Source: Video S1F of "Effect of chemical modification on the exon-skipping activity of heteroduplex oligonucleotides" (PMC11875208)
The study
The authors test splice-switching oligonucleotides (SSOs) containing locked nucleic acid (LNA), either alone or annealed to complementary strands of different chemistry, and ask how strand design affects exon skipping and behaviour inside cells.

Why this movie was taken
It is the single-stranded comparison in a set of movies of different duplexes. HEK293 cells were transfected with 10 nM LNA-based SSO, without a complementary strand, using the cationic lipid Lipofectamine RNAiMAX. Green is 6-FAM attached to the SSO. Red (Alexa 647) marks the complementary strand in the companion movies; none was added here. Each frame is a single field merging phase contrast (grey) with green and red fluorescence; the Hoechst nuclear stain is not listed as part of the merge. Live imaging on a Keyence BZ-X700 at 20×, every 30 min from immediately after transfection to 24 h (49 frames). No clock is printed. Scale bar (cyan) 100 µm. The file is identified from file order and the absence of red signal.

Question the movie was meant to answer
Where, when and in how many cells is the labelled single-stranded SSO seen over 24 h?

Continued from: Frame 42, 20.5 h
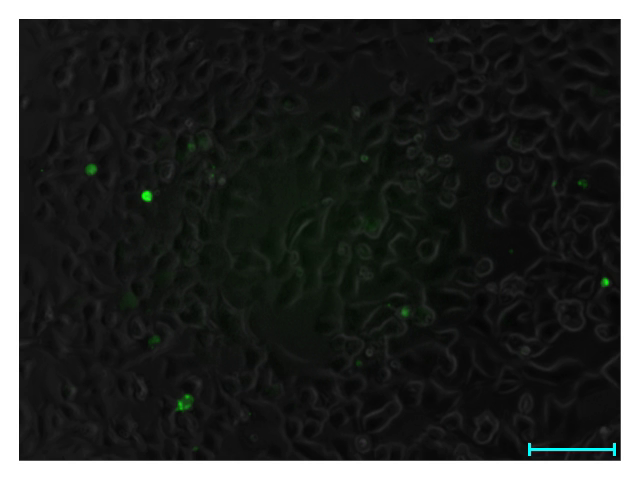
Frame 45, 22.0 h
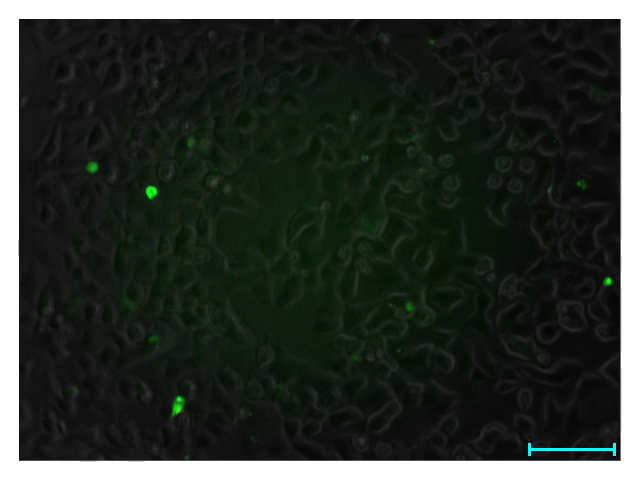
Late in the day two bodies keep gaining label, with no new filled nucleus evident; the haze jumps across cell borders only at 22.0 h, as background.

The large body low in the sheet changes most. It narrows and lengthens over 21.0–21.5 h while its total label climbs by about a third before the haze rises, and by 22.0 h it holds roughly two-thirds more than at 20.5 h. Diffuse label fills much of the space between its bright grains. A contracting or turning cell would crowd grains together but would not add signal, so it is probably collecting complexes, or SSO is leaving acidic endosomes and brightening.

The small late-labelled body brightens until 21.0 h and then levels off near the display's ceiling, drifting about 6 µm. From 21.0 h it is drawn into a blunt teardrop with a small darker spot near its centre. The spot could be a nucleolus, a vacuole or a shrunken nucleus surrounded by labelled cytoplasm, so nuclear delivery is no better supported, and a dying cell remains possible.

The smaller mid-sheet body moves about 8 µm while its neighbouring pinpoint barely moves, again suggesting separate cargo.

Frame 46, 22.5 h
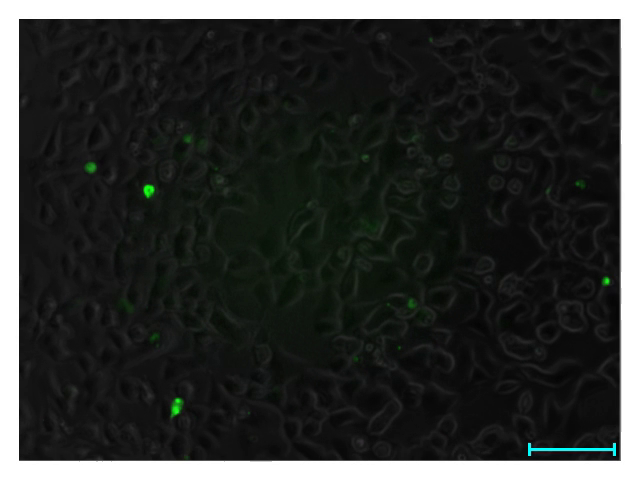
Delivery stays where it was: no new filled nucleus is evident at 22.5 h, and the haze falls back across cell borders while the bright bodies keep nearly all their label, so the jump at 22.0 h was background. The small late-labelled body keeps its teardrop shape and brightness and shifts only about 4 µm, as several other structures do, so field drift may contribute. Its dark spot persists near the centre and is slightly deeper. A large unlabelled nucleus inside labelled cytoplasm would be wider than this, so a nucleolus or small vacuole is more likely, though a shrunken nucleus in a dying cell could look similar.

The large body low in the sheet holds the label it gained, with two bright lumps joined by dimmer signal. Much of its cargo is therefore probably still clustered, although diffuse label between the lumps leaves room for some release. The smaller mid-sheet body becomes less even and moves a few micrometres farther from its neighbouring pinpoint, again favouring separate cargo.

An unlabelled small rounded body slides about 16 µm over the central cells, probably as debris or a loosely attached cell.

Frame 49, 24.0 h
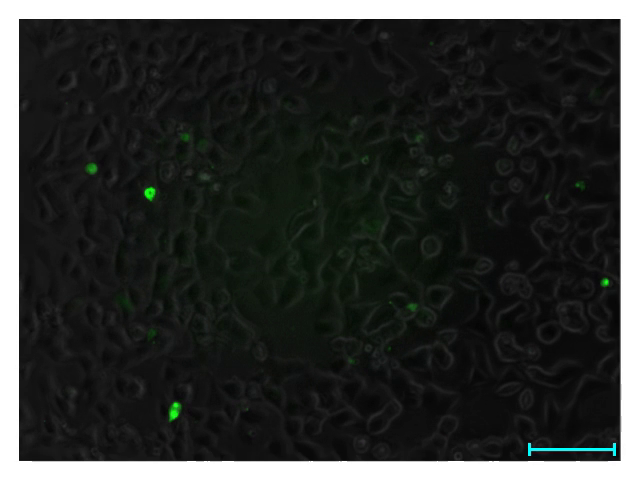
By 24.0 h the SSO is still visible in only about a dozen bodies or clumps among hundreds of cells, with no new filled nucleus; sparse bright cells never gave way to sheet-wide labelling. Delivery below this camera's sensitivity remains possible at 10 nM, so these frames cannot say how much exon skipping occurred.

The first filled cell is a small, faint patch that has hardly moved, and the body near the sheet's edge is almost gone, so label in these probable nuclei has not built up. The smooth disc keeps its even label. The small late-labelled body also stays bright, and the dark spot near its centre is deeper than at 22.5 h throughout 23.0–24.0 h. Something inside persistently excludes SSO, perhaps a vacuole or nucleolus, so nuclear delivery stays unproven. The large body low in the sheet is slightly brighter still and keeps bright grains within diffuse label, so trapped and released SSO may coexist there.

Unlabelled cells remain active: one shifts about 20 µm and becomes a smooth ring, perhaps rounding for division. One of four clustered rounded bodies loses its clear outline by 24.0 h, probably by flattening, shifting or detaching.

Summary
Cationic lipid carries the LNA SSO onto HEK293 cells; SSO must leave endosomes to reach nuclear pre-mRNA. Only a small minority of cells held distinct 6-FAM signal, and two patterns emerged. Nucleus-shaped, diffuse bodies appeared early: one at 0.0 h, one in a cell that rounded at 1.0 h and shared its label between two probable daughters by 3.5 h, one at 2.0 h and a faint one at 8.0 h. The brighter ones then faded. Compact or rounded bodies instead gained label over hours. A lumpy body became a smooth disc by 10.0 h and, at similar haze, held roughly 3.5 times its 3.5 h signal by 22.0 h. Two more filled late: a large granular body from 18.5 h and a small one from 19.0 h, both among the brightest to 24.0 h. The large complex cluster stayed granular and lost more than half its signal after 7.0 h. The central haze rose and fell across cell borders, and most tracked labelled bodies brightened and dimmed slightly with it, so brightness is best compared at similar haze.

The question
The movie answers partly. Distinct SSO signal is present from 0.0 h and remains in pinpoints, clumps and a few filled bodies, about a dozen larger ones among hundreds of cells at 24.0 h. It never spreads through the sheet (compare 0.0, 7.0, 11.5, 17.0 and 24.0 h). The clearest late gains inside the sheet are at 18.5–22.0 h; the arrival at 7.5–8.0 h carried label in. Two companion duplex movies, with the same analysis threshold, showed 18 and 21 labelled bodies by 4 h and 41 and 50 by 24 h, against 7 and 9 here. Display scaling may differ between movies, so this comparison is only rough.

Nuclear location is likely for the diffuse, nucleus-shaped bodies but unproven without Hoechst. Weak uptake could fall below detection, especially in the darker margins, and 6-FAM shows neither intact strand nor exon skipping. One field gives no reliable labelled fraction.

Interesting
First, compact bodies gain label while nucleus-shaped ones fade, which display scaling alone cannot produce. Late bright bodies may be stressed or dying cells taking up SSO, or cells unquenching 6-FAM as endosomes open. Confidence in the gains is high, in their cause low. The small late body's dark spot (21.0–24.0 h) could be a nucleolus, vacuole or shrunken nucleus. Nuclear, nucleolar and viability dyes with confocal imaging would distinguish these.

Second, the first filled cell's body broadens and dims at 11.0–11.5 h and, at similar haze, holds roughly a third less label by 16.0–19.5 h; the body near the sheet's edge fades further. Nuclei may flatten, SSO may be exported, diluted or degraded, or 6-FAM may bleach. Confidence in the fading is moderate to high, in its cause low. A pH-insensitive dye, frequent tracking and unilluminated controls would test this.

Third, rounded outlines appear more numerous by 17.0–24.0 h, mostly without label, and similar outlines appear late in the two companion movies examined. They probably reflect culture crowding, division, lipid stress or focus common to all, not this single strand. Lipid-only and untreated controls with mitotic and caspase markers would help.

